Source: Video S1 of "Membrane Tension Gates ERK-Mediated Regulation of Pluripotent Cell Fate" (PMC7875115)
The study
The authors use mouse embryonic stem cells (ESCs) to ask how cell shape and cell mechanics relate to signalling and fate during the first step of differentiation, exit from naive pluripotency. Cells are kept naive in N2B27 medium with two inhibitors (PD0325901 and CHIRON) plus LIF; exit is started by changing to N2B27 alone.

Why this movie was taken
It is part of the basic description of the cells during exit, with no other perturbation mentioned. The ESCs stably express LifeAct-GFP, which labels filamentous actin. Live confocal imaging at 37°C and 5% CO2. Two panels show the same field: left, bright field; right, LifeAct-GFP in greyscale (panel identities inferred from their appearance and the methods). The printed clock is hours:minutes after the medium change, from 06:00 to 22:20, one frame every 20 min, 50 frames. No scale bar is visible; whether the fluorescence is a single plane or a projection is not stated.

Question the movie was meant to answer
What, if anything, happens to the shape, surface and filamentous actin of the cells over these hours, and when?

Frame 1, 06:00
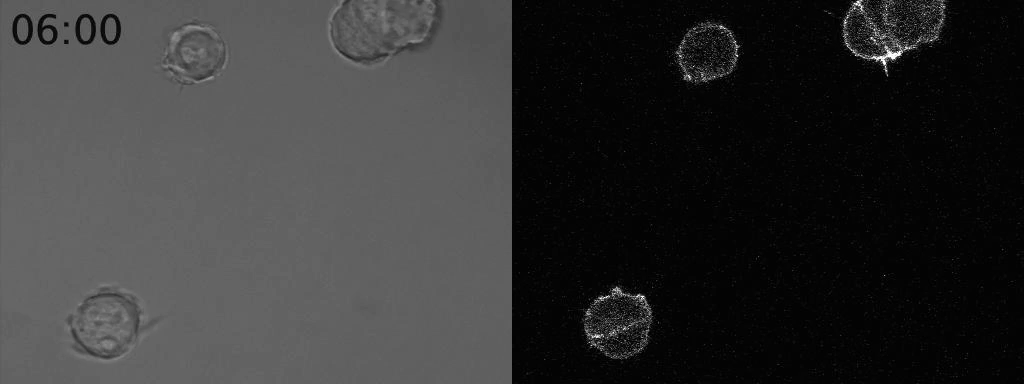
These mouse ESCs are six hours into losing the signals that held them naive. PD0325901 had blocked MEK/ERK signalling, CHIRON had inhibited GSK3 and so stabilised β-catenin, and LIF had activated STAT3. Without them, ERK signalling can rise and the naive transcription network is dismantled, typically over about a day and not in step between cells. Cell shape depends on the actin cortex, a thin actomyosin layer tethered to the membrane by linkers such as ERM proteins. Cortical tension and strong attachment favour a round cell, whereas weaker tension or attachment, or more branched actin and adhesion, allows blebs, protrusions and spreading. The movie asks whether and when that balance shifts.

For now the cells remain rounded and compact. In the isolated upper cell, LifeAct outlines a nearly circular cortex. The lower body is probably two tightly apposed cells, since an F-actin line crosses it like a shared contact; recent division could explain this, but no division is seen. Its free surface carries small actin-rich bumps, and the cluster at the upper edge has internal contacts and a bright actin focus with a thin spike where cells meet its margin. The surface is therefore already somewhat active, though without a naive frame we cannot say whether exit caused this.

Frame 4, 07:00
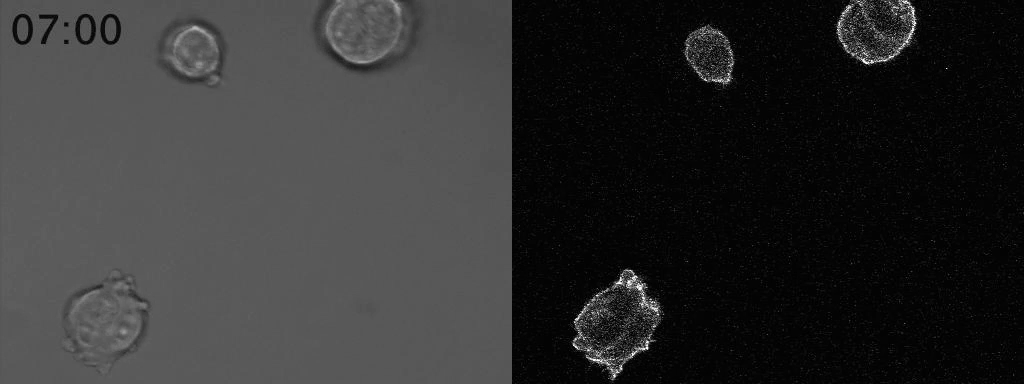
The cells have begun to push out local protrusions while their bodies stay compact, so surface activity is rising before any real spreading. The isolated upper cell gathers F-actin into a tuft on one side by 06:20. At 06:40 it is teardrop-shaped with a spiky tuft at a different site, and by 07:00 the tuft has gone, leaving only a small knob. Such quick turnover suggests transient, actin-driven probing without lasting adhesion.

The lower body becomes oval and by 07:00 carries clustered rounded bulges and pointed projections. The bulges resemble blebs, which form where pressure lifts membrane off a weakened or detached cortex; their LifeAct rims suggest that actin has already reassembled beneath them. Twenty-minute sampling misses most of a bleb's usual life of about a minute. Its internal F-actin line fades from view, probably through rotation or the focus shift, so cell number remains uncertain. The upper-edge cluster instead looks rounder and smoother, showing that the response is not synchronous.

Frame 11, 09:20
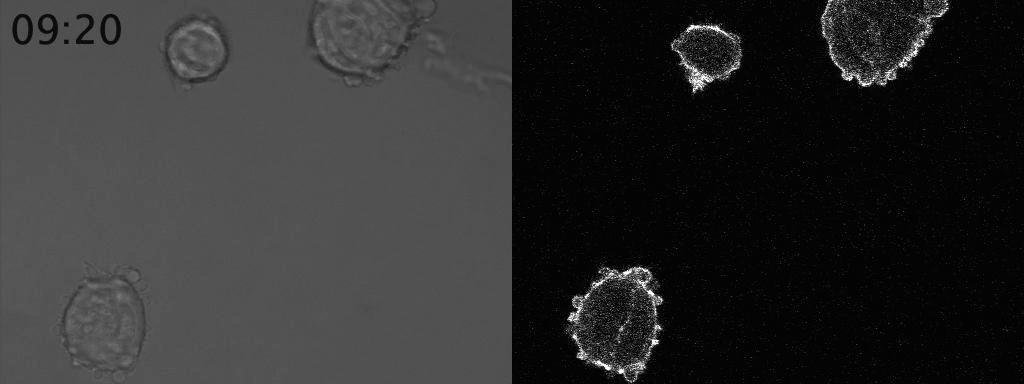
Blebbing has become sustained and now involves all three groups, so the cortex is repeatedly losing its hold on the membrane while the bodies stay rounded. The upper-edge cluster, still fairly smooth at 07:20, bulges at 07:40 and is lobed around its visible free edge by 08:00. The lower body is ringed with rounded, LifeAct-rimmed blebs by 08:00, and their pattern differs in every later frame, which fits repeated rounds of bulging and actin reassembly. Weaker membrane-to-cortex attachment, for example through less active ERM linkers, or stronger myosin contraction could each cause this; LifeAct cannot separate them. Apoptosis is less likely, as no body shrinks or fragments over these two hours. The lower body's section instead enlarges by about a third, through growth, flattening or a changed optical level.

The lower body's internal F-actin line has returned, strengthening the two-cell reading. Its blebs lie on the free surface, perhaps because adhesion stabilises the contact.

The isolated cell alternates between blebs and actin-rich protrusions. A narrow stalk at 08:00 gives way to two F-actin-rich points joined by a straight edge at 08:20, perhaps brief attachments. It is smooth again at 08:40, blebs at 09:00, and has a pointed tuft at 09:20.

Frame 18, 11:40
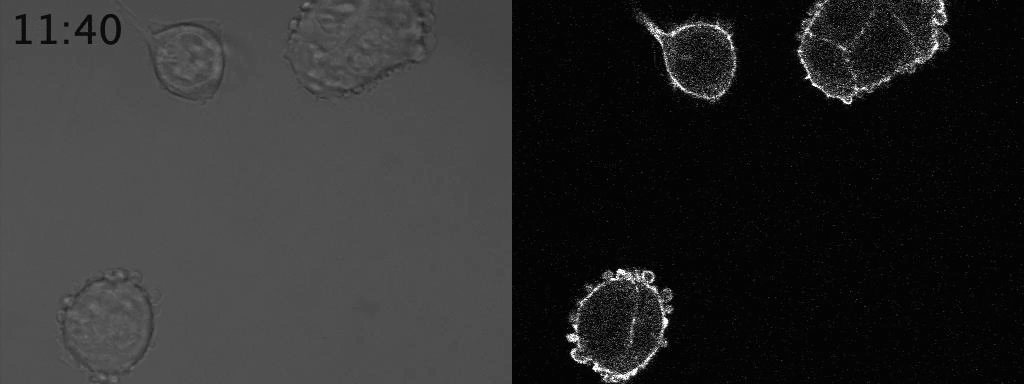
The isolated cell is switching from blebbing to actin-driven protrusion, the clearest change so far. It is still small and ringed with blebs at 10:00. By 10:40 its section is nearly half as large again, with a mostly smooth cortex and a long F-actin-lined process. Protrusions then appear at other sites, leaving one long process and a teardrop-shaped body at 11:40. The angular corners suggest anchored, tensed attachments, probably through integrin adhesions and branched or bundled actin. The larger section fits early spreading, although a different optical level could contribute. The shifting processes show that no stable front has formed.

The upper-edge cluster broadens and shows several internal F-actin contacts, so its cells stay joined while their free edges bleb less prominently. The lower pair keeps its contact line and remains compact. Its blebs thin out at 09:40–10:00 without disappearing, then surround it again at 11:20, so "sustained" is better read as blebbing that waxes and wanes. The transition is thus asynchronous, and neighbour contact may delay spreading.

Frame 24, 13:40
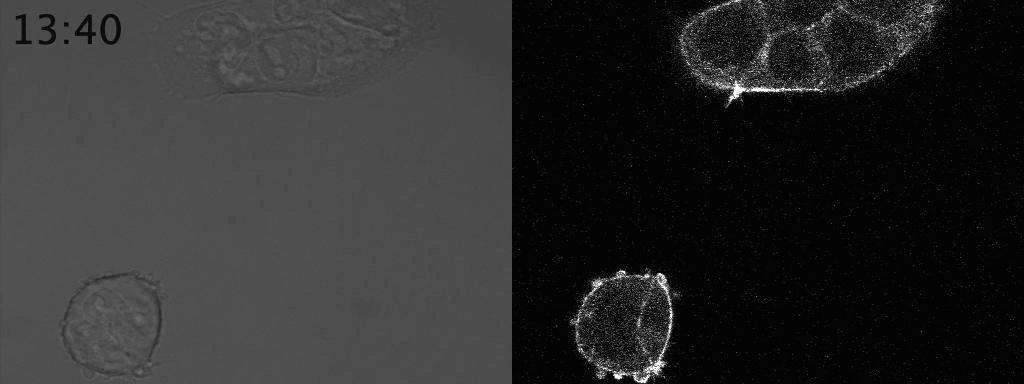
The upper cells have moved from blebbing to adhesive, actin-driven spreading, and the isolated cell has joined the cluster. The cluster's free edge trades blebs for F-actin-rich spikes by 12:20, then smooths by 13:00 as bright field shows a thin skirt extending beyond the cell bodies. Meanwhile the isolated cell keeps changing the site of its protrusions. Between 13:00 and 13:20 the gap closes and an F-actin-lined contact appears, with a bright focus where it meets the free margin. E-cadherin probably holds this junction, though it is not labelled.

By 13:40 a straight F-actin cable runs along the margin from a spiked focus, suggesting actomyosin tension between anchored points. Fading blebs fit lower pressure or firmer membrane support, but LifeAct cannot tell which.

The lower pair stays compact and blebbing, although by 13:40 its blebs are smaller and one side has straightened beside an F-actin-rich corner, perhaps early attachment. Because the multicellular cluster spread first, neighbour contact alone does not explain the pair's delay, as I suggested earlier.

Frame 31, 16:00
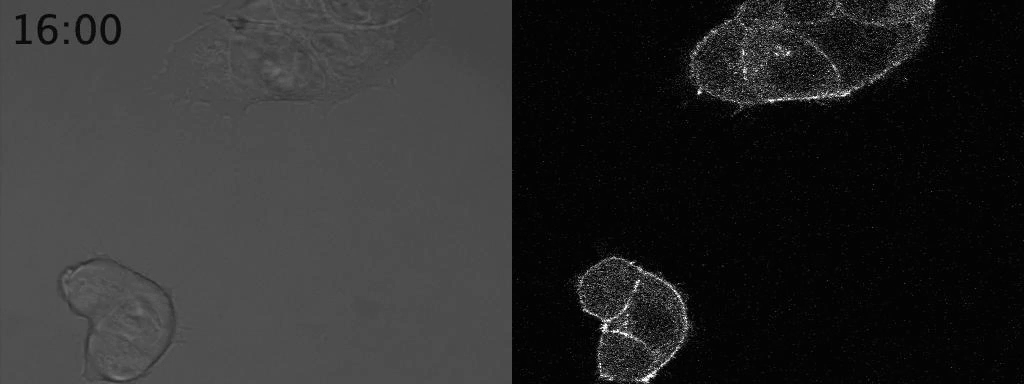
Two cells, one in each group, now enter mitosis almost together. In the lower pair both cells bleb until 15:20. At 15:40 the body is nearly circular, and the dark zone that marks the larger cell's nucleus has filled in, its LifeAct level roughly doubling, as expected when the nuclear envelope breaks down. The few remaining bumps lie mainly on the partner. By 16:00 two small F-actin-outlined cells sit either side of a new cleft with bright F-actin at its base, and a crescent-shaped partner still adheres to both, so the pair has become three. Mitotic rounding, in which other cells raise cortical tension and phosphorylate ERM linkers (PMC10165398), explains the sudden smoothing better than a step in exit. It is too brief to account for the hours of blebbing before it. Chromosomes are unlabelled, and cytokinesis fell between frames.

The upper cluster stays spread and bleb-poor while its marginal actin keeps remodelling. Its outermost cell, the formerly isolated one, pulls in to a dome at 15:40, leaving a notch flanked by F-actin foci, and its nuclear zone fills in likewise while its neighbour's stays dark. By 16:00 a smaller, flatter cell with a returning dark zone occupies this edge, so it has probably divided, though a sister is not yet clear. This cell had therefore spread before dividing.

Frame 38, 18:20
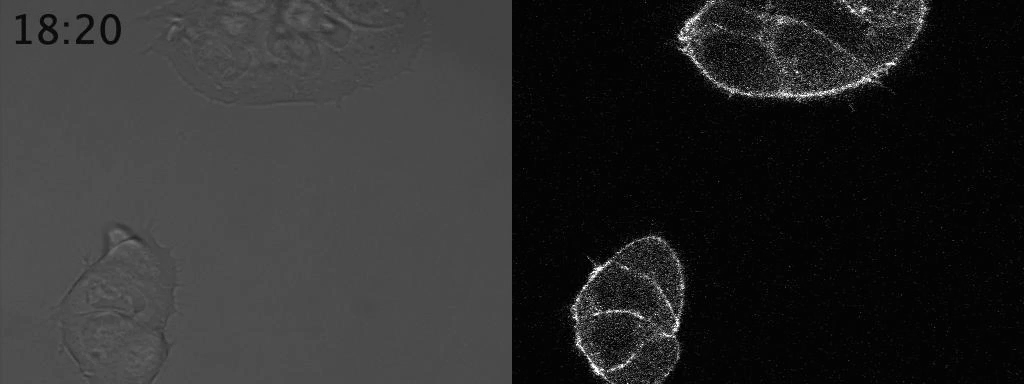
The lower group first pulls itself into a compact ball, then divides again and starts to attach. By 16:20 the cleft has closed and three cells form a near-sphere around a three-way junction, confirming the earlier division. F-actin is stronger on the free surface than along most contacts, as expected if outer cortical tension exceeds contact tension, which drives compaction in other cell clusters. Small rounded blebs return and are most prominent at 17:20–17:40, so blebbing outlasts division.

At 18:00 the surface is nearly smooth, with a few thin spikes, and the remaining partner's dark nuclear zone has filled in while its neighbours' persist, again marking mitosis. By 18:20 the group is elongated and contains four cells, two of them flanking a notch with an F-actin focus, so that partner has almost certainly divided. Smoothing has thus preceded both divisions. In bright field a thin skirt with a toothed edge now extends along one side, beyond the LifeAct outline, so substrate attachment is beginning as the daughters separate.

The upper cluster stays spread, its marginal F-actin now a smooth arc with shifting spikes. By 17:00 two F-actin-bounded cells with dark nuclei occupy the end where one cell had rounded, supporting a division there too.

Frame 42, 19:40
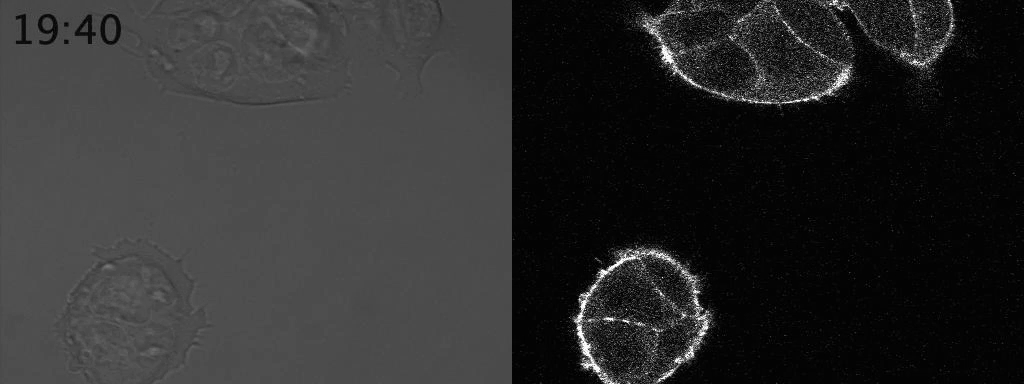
The lower group is now spreading by adhesion, hours after the upper cells. At 18:40 F-actin spikes line one side of its free edge, where bright field shows the thin skirt widening. By 19:00 the skirt is broader and drawn into points, and it reaches around most of the visible margin by 19:40. The skirt partly exceeds the LifeAct outline, so the optical section probably passes above its thinnest part. It is probably a sheet of branched actin with bundled spikes, anchored by integrins. Prominent blebs do not return, and the internal contacts persist, so the four cells spread as a joined group.

The upper cluster is spread but not static. Spiky F-actin concentrates at one end at 19:00, then weakens. At the other end a cell partly outside the field is rounded at 19:20, with a dark bright-field border and LifeAct spread evenly through it, while a notch forms nearby. By 19:40 two smaller cells with a straight contact lie at that place, across a cleft from their neighbour, and one margin carries a pointed foot. The cell has therefore probably divided, and its rounding may have parted it from the cluster, although the field edge hides part of the event.

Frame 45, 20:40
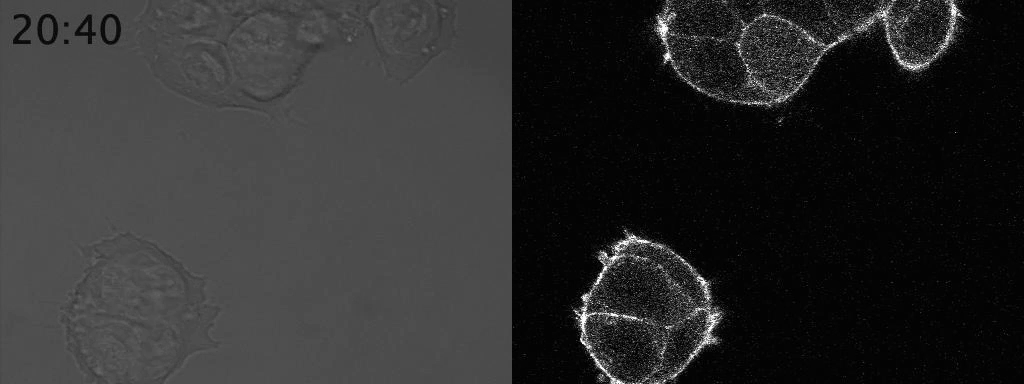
Spreading is holding in both groups, while one cell at the upper cluster's edge rounds up for mitosis. The cluster's margin is a straight F-actin cable from a bright focus to a corner at 20:00, the outline expected when a tensed bundle is held at both ends. At 20:20 the edge cell behind that cable loses its dark nuclear zone: LifeAct there more than doubles and becomes even throughout the cell, while the neighbouring nuclei stay dark, as expected once the nuclear envelope has broken down. By 20:40 the cell has rounded into a bulge with a dark bright-field border, and its neighbour's contact curves around it to occupy more of the free edge. Mitotic cortical tension is the likely cause. A faint F-actin speck beyond the outline coincides with a pointed foot in bright field, supporting adhesion below the optical section.

The 19:40 cleft was not a complete separation: a narrow bridge is visible at 20:00, and by 20:40 an F-actin-lined strand still links the outlying cell, which extended spiky processes at 20:20 and then withdrew them.

The lower group keeps its skirt, shifting spikes and internal contacts, without renewed widespread blebbing.

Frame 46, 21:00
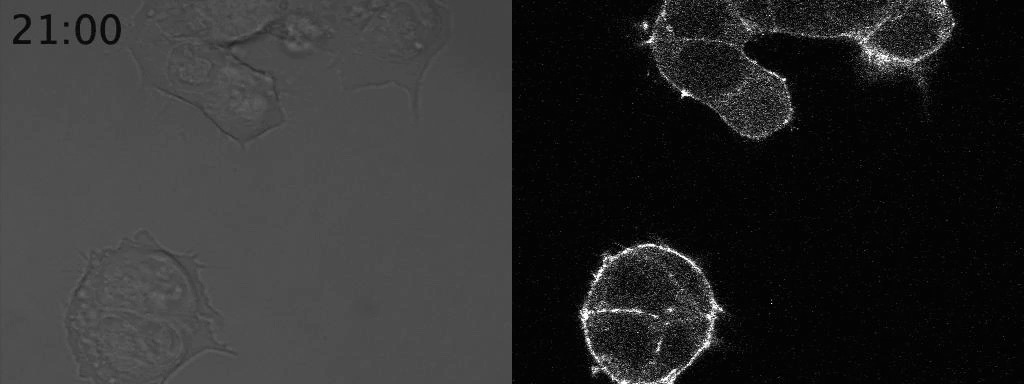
The upper cluster's rounded cell has probably just divided, opening a deep cleft. In its place a smaller cell projects outward as a lobe. Its LifeAct is still even throughout, without the dark nuclear zone its neighbours show, as expected of a cell fresh from mitosis. The cleft lies on one side of it, with bright F-actin near the base, and a faint F-actin contact ties it to the adjoining cell on the other. This resembles the lower group just after its divisions, when daughters flanked a notch. The sister is not resolved in this section, so the division remains an inference. The lobe's outline is angular in bright field, and small F-actin foci mark its corners, so the daughter is probably already held at points of adhesion. Post-mitotic elongation and spreading therefore explain the outward move better than migration away from the cluster.

The outlying cell now meets a neighbour broadly instead of through a strand, supporting reversible junction remodelling rather than separation. Diffuse F-actin at its base and a long, thin process in bright field suggest a spreading foot, perhaps partly outside the focal plane.

The lower group keeps its spiky skirt and lengthens one pointed process, although its LifeAct outline is nearly circular. Its cell bodies can therefore stay domed above a spread base. Neither group shows widespread blebbing.

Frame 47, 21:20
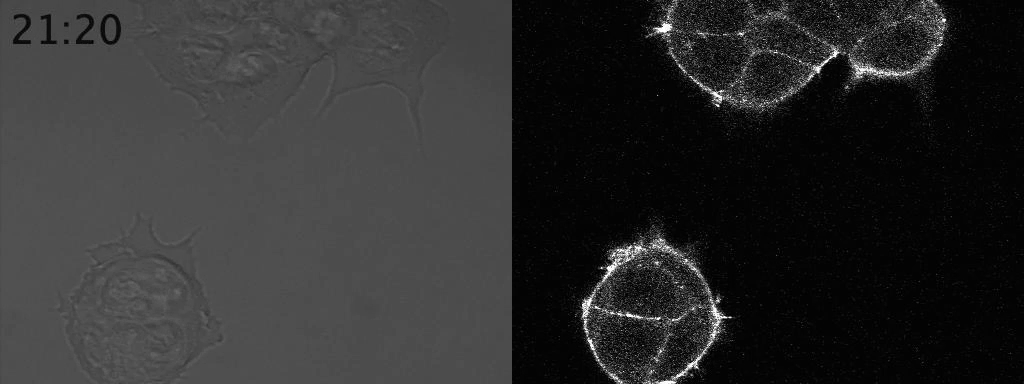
The upper cluster's division is complete and the daughters have closed ranks. Two small cells, separated by a curved F-actin contact, now occupy roughly the territory of the cell that rounded at 20:40. The lobe's dark nuclear zone has returned, as expected once the envelope re-forms. The cleft beside it has largely gone and the free edge forms a smooth arc, so the outward lobe of 21:00 was a brief post-mitotic shape and not the start of sustained migration. The lower group's cleft likewise closed within 20 minutes of its division. A bright F-actin segment at the former cleft suggests that actomyosin contraction and renewed adhesion drew the cells together. In bright field, a thin pointed foot still reaches about as far as the lobe did, with hazy LifeAct over part of it, so the body probably withdrew while substrate adhesions held, although the foot could have regrown.

The outlying cell stays joined across a narrow notch and now has two pointed feet. The inward-curved edge between them is the shape expected of a tensed margin held at adhesions.

The lower group extends its skirt into several points, with a spiky F-actin tuft at their base, while its bodies and internal contacts change little. Spreading continues at the base without renewed widespread blebbing.

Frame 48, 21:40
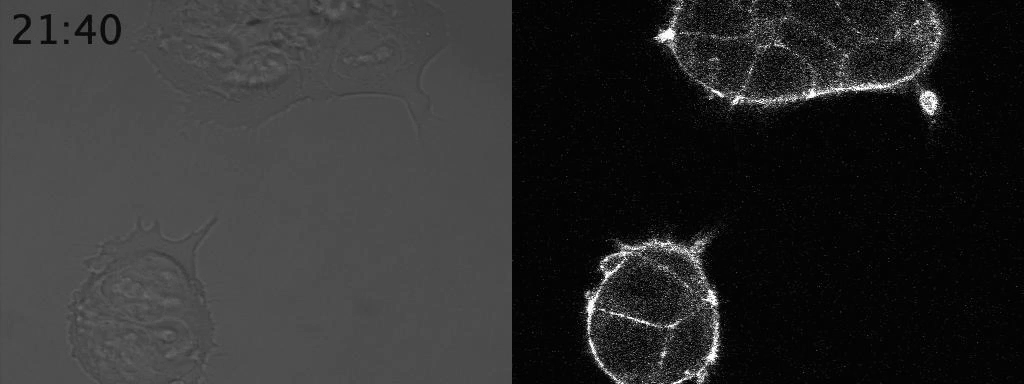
The upper cluster has sealed the notch beside the outlying cell and now shares one continuous margin with it, so that cell has been drawn back in after two hours of loosening. A single F-actin band runs along the free edge of both, with a bright focus where an internal contact meets it. This suggests that junctions let neighbouring cells link their marginal actomyosin into a common tensed cable, although myosin and cadherin are unlabelled. In bright field, a basal sheet fills the space between the former feet, so new protrusion probably helped close the gap along with contraction.

The outer foot persists as a thin process and now carries a rounded, F-actin-rimmed swelling, joined to the cell by a faint strand. It could be a local bleb or membrane gathered as the process retracts; one frame cannot say which.

The lower group replaces several short points with fewer, one of them longer, and a small F-actin-rimmed bulge appears on its edge. Its internal contacts persist, so the remodelling is mainly peripheral.

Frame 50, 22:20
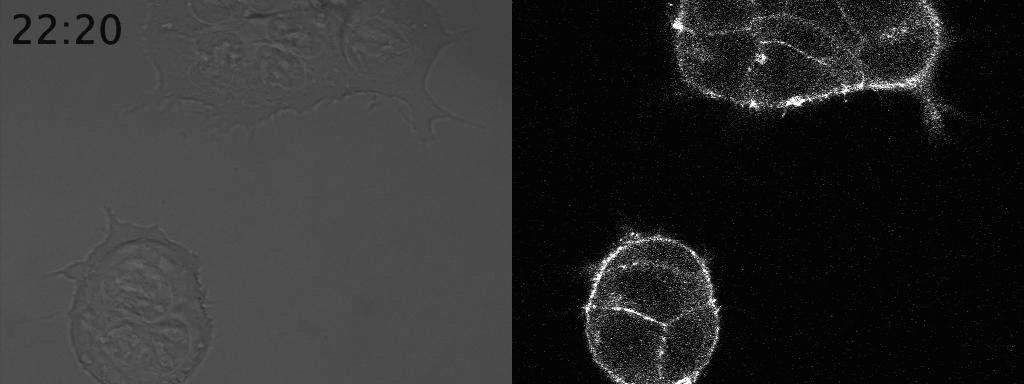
Both groups end the movie spread and bleb-poor, with turnover now mainly in their basal protrusions. The swelling on the upper cluster's outer foot is gone by 22:00, leaving a long, thin process with little LifeAct. By 22:20 this has become a broader, branched foot with hazy F-actin, so the swelling was probably a local bleb or transient membrane bulge, and wholesale retraction is less likely. The shared margin stays closed, but its smooth F-actin band breaks into foci with short spikes, perhaps new anchoring points.

The lower group withdraws its longest point by 22:00 and extends others elsewhere by 22:20; its small bulge gives way to a brief F-actin tuft, while its contacts persist.

Overall, the cells passed from rounded, recurrently blebbing bodies to adhesive, actin-driven spreading, the upper cells around 11–13 h and the lower group from about 18:20. Mitoses interrupted this course with brief rounding in both groups, but the formerly isolated cell spread before it divided, so division was not required for the switch. The order fits a cortex changing its membrane attachment and tension during exit, but neither was measured, and naive controls are absent.

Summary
The shape of these ESCs depends on a contractile actin cortex, its attachment to the membrane, and adhesion to neighbours and substrate. At 06:00, six hours after 2i/LIF removal, the cells were rounded and compact with small F-actin bumps. From about 07:00 to 09:20 blebs appeared on all three groups, rimmed by LifeAct where cortex had reassembled; they then waxed and waned. The isolated cell, after brief earlier protrusions, switched to long, shifting F-actin processes from about 10:40 and joined the upper cluster at 13:00–13:20, while that cluster lost its blebs and spread a thin skirt. The lower pair kept blebbing to 15:20, smoothed and divided by 16:00, blebbed again until about 17:40, smoothed and divided once more by 18:20, and began spreading at that time. In the upper cluster, cells rounded and probably divided around 15:40–16:00, 19:20–19:40 and 20:20–21:20, the later two with clefts that soon closed. Both groups stayed spread to 22:20, while basal feet and marginal F-actin cables kept remodelling. This sequence would fit a temporary weakening of membrane-to-cortex attachment followed by stronger substrate adhesion, but neither was measured.

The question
The movie answers the descriptive question partly. The cells went from rounded, through a bleb-rich period, to spread and bleb-poor. F-actin changed from a rounded cortical outline (06:00), to bleb rims (08:00; lower pair at 11:20–11:40), to spikes and smooth or cable-like margins (upper cluster at 13:40 and 18:20; both groups at 22:20). The order is clear, but timing is not shared: upper cells spread around 11–13 h, the lower group from about 18:20. Brief rounding during mitosis must be separated from this slower change. Only three starting groups are visible, the first six hours and a naive control are missing, and no fate marker is shown. It therefore cannot show that exit caused the change, or by what mechanism.

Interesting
First, neighbouring groups spread more than five hours apart in the same medium. In other work, mouse ESCs generally lose naive identity after a division (PMC7594744). Here the formerly isolated cell spread before dividing, whereas the lower group spread as its last undivided cell divided, so spreading need not wait for division. The delay is clear, its cause unknown. Test: image many cells with a Rex1 reporter and a cell-cycle marker, on controlled substrates.

Second, the lower group smoothed before both of its divisions, and blebs returned after the first but not the second. At 15:40 the remaining bumps lay mainly on the partner of the mitotic cell. Mitosis may briefly restore membrane attachment or cortical tension without itself ending the blebbing state. Confidence is moderate, from two events in one group. Test: label chromosomes and phospho-ERM, measure tether force through mitosis, and express constitutively active ezrin.

Third, mitosis probably opened the upper cluster's clefts. A cell rounded before the cleft of 19:40, and another lost its dark nuclear zone at 20:20, rounded at 20:40, left a lobe beside a cleft at 21:00 and was replaced by two cells at 21:20; a continuous F-actin margin ran across the site by 21:40. Rounding may pull cells off their neighbours, and junctions then reseal them. The sequence is well supported; the force is a guess. Test: image H2B, E-cadherin and myosin, and arrest cells before mitosis.

